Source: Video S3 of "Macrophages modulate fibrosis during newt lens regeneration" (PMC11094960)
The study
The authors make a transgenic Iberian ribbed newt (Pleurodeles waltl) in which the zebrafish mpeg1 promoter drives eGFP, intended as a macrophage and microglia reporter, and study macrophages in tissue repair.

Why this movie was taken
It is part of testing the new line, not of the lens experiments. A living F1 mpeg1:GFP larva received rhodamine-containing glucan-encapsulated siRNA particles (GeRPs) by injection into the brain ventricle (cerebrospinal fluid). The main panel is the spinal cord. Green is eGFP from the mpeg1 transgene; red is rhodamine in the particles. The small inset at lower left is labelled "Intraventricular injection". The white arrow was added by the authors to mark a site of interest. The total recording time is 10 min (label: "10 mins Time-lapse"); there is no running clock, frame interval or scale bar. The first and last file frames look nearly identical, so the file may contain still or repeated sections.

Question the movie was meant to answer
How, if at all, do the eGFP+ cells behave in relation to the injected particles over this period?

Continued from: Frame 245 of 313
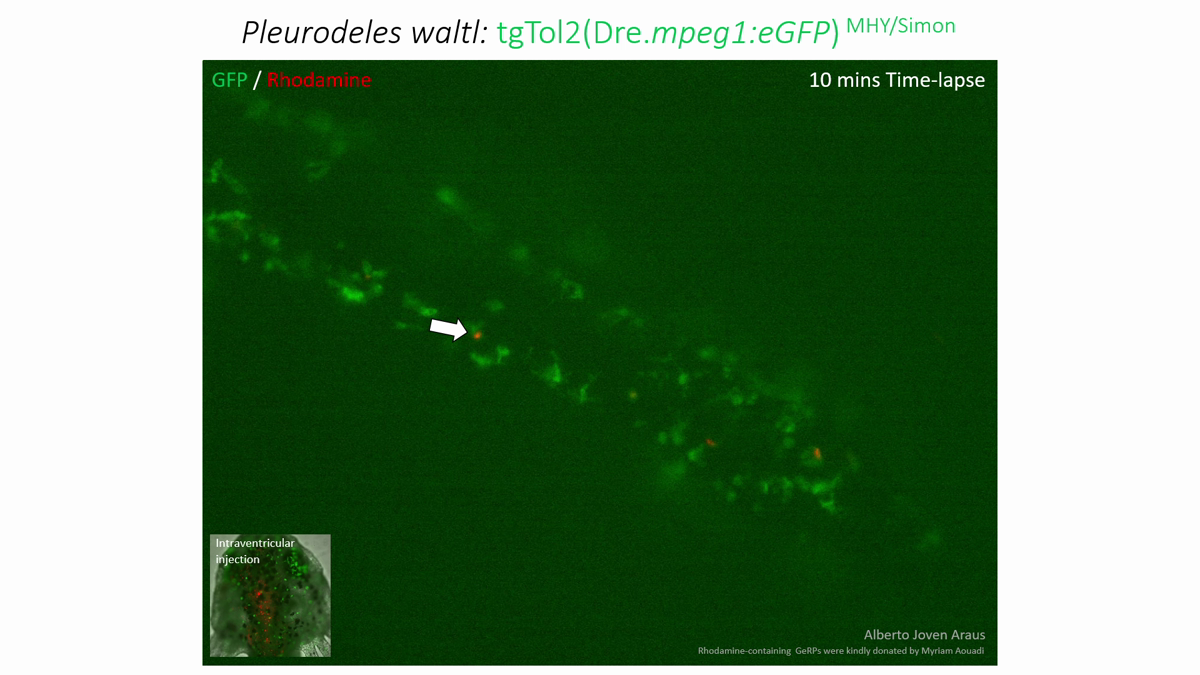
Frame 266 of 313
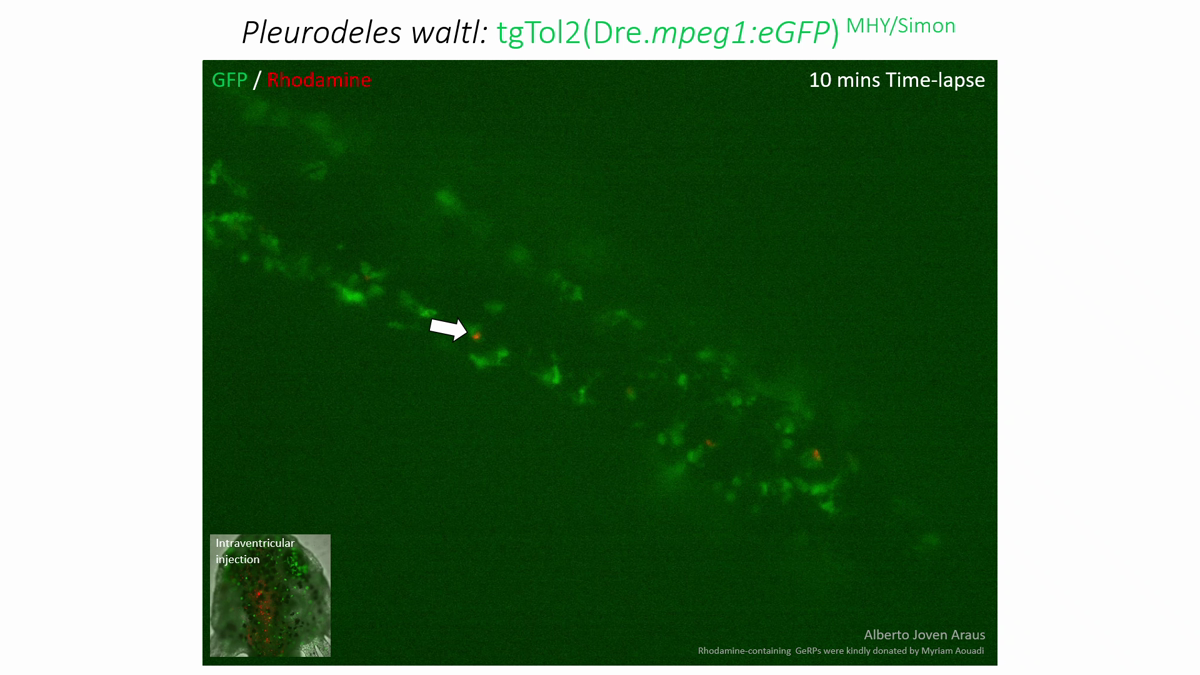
The eGFP+ phagocytes remodel on a small scale, and the clearest event is at the compact spot farther along the cord, not at the arrowed particle. There the remaining rhodamine has shifted from the centre of the eGFP to its far edge, by more than its own width, and the eGFP shifts slightly the same way and lengthens. A particle moved about by the cell that holds it would do this, which strengthens that spot as an uptake candidate. The rhodamine is now dim, however, so a change in depth or a second, fainter particle could mislead.

At the arrowed particle, the eGFP mass stays against one side, neither spreading around the rhodamine nor leaving it, and the particle barely moves. Contact remains likelier than demonstrated uptake. The cell opposite the crescent has drawn its necked lobe back into a broader arm and again forms a shallow cup, so its earlier projection was brief, and its gap to the particle remains. Behind the arrow, the small eGFP spot shifts farther from the particle, as a cell or process tip moving independently of it would.

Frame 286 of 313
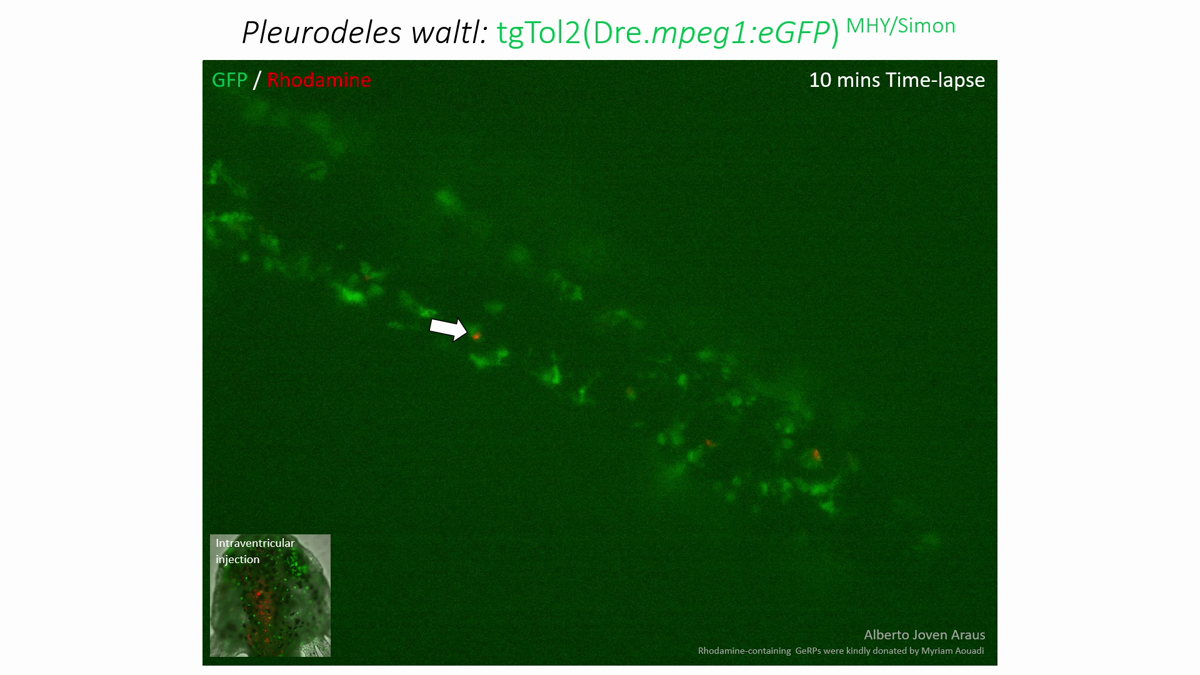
The eGFP+ phagocytes and the rhodamine particles show no visible change. The eGFP mass still lies along one side of the arrowed particle, the cup-shaped cell opposite the crescent keeps its streak and its gap, and the small eGFP spot behind the arrow has not moved farther away.

Cells that were remodelling at each earlier step would be unlikely to stop together down to their faintest edges, so this is another held image with no living time passing. It does not show that surveillance has paused or that the contact is stable, and the displaced rhodamine in the compact spot farther along the cord has not been confirmed by lasting here. Partial contact remains the likeliest reading at the arrowed particle, with engulfment unproven. A later recorded moment would need to show an enclosing eGFP rim, or the particle moving with a cell, to change that.

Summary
The eGFP+ cells behave like surveying phagocytes, probably microglia or macrophages, extending and retracting processes while most cell bodies stay put. Rhodamine particles, probably carried to the cord by cerebrospinal fluid, mostly stay nearly still.

The opening (frames 1–74) is the last recorded image shown first, so the time-lapse begins at frame 75. It holds 20 separate images, each shown for about ten frames, with the last held to the end. They would be about 30 s apart if evenly spread over the labelled 10 min.

In order, the arrowed particle first lies in a dark gap, and the crescent-shaped cell's tail ends about four particle-widths away (75). The tail lengthens step by step (85–125) and reaches the particle after about 3 min (136). Its tip then swells against one side (146–186), the stalk parts from the cell body (from about 176), and the arm's remnant shortens toward the particle (196–206). An eGFP mass stays there to the end (206–286). Meanwhile the crescent's body loses about 40% of its eGFP, while body, arm and mass together keep a roughly constant total (within about 15%).

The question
The movie answers partly. It shows an eGFP+ cell extending a process to a particle, and eGFP moving to that site and staying for about half the recording. Frames 95, 105 and 124 show the approach, frame 136 the arrival, frame 166 the swelling, and frames 216 and 286 the lasting mass. Contact is therefore likely. Engulfment is not shown: eGFP stays on one side, the particle is not carried, and depth is unresolved. Directed attraction is also unproven, because the cup-shaped neighbour does not advance and a small eGFP+ body nearby moves away.

Two other sites are better candidates for uptake. A compact spot farther along the cord gains about half as much eGFP again while its rhodamine dims and shifts within it. A round eGFP+ cell carries a particle at its rim in every recorded image. Neither shows the moment of entry.

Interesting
1. The crescent cell's arm swells at its tip, its stalk breaks from the body end, and the eGFP stays with the particle. In zebrafish brain, microglia form phagosomes at branch tips and then transport them to the cell body (PMC9674339); here the particle is not brought back. This could be branch uptake on an unseen tether, a shed piece of cell, or a cell crawling out from under another. The small body behind the arrow moves its contents the same way without a visible particle, which favours locomotion as a possible explanation. The transfer is clear, its cause uncertain. Fast volumetric imaging with membrane, nuclear and actin reporters would distinguish these.

2. Only one of two close neighbours reaches the particle. The cells may differ in receptors or state, or the reach may be chance. Confidence is low. Many encounters could be compared with glucan-free particles of equal size, with and without blocking glucan receptors.

3. Rhodamine fades at the compact spot and the round cell but not at the arrowed particle, so uniform bleaching does not explain it. Particles could be moving in depth or being handled inside cells. Confidence is low to moderate. A pH-sensitive particle dye imaged in depth would test uptake, and sections stained for microglial, meningeal and canal-lining markers would show which phagocytes form the bands along the cord.

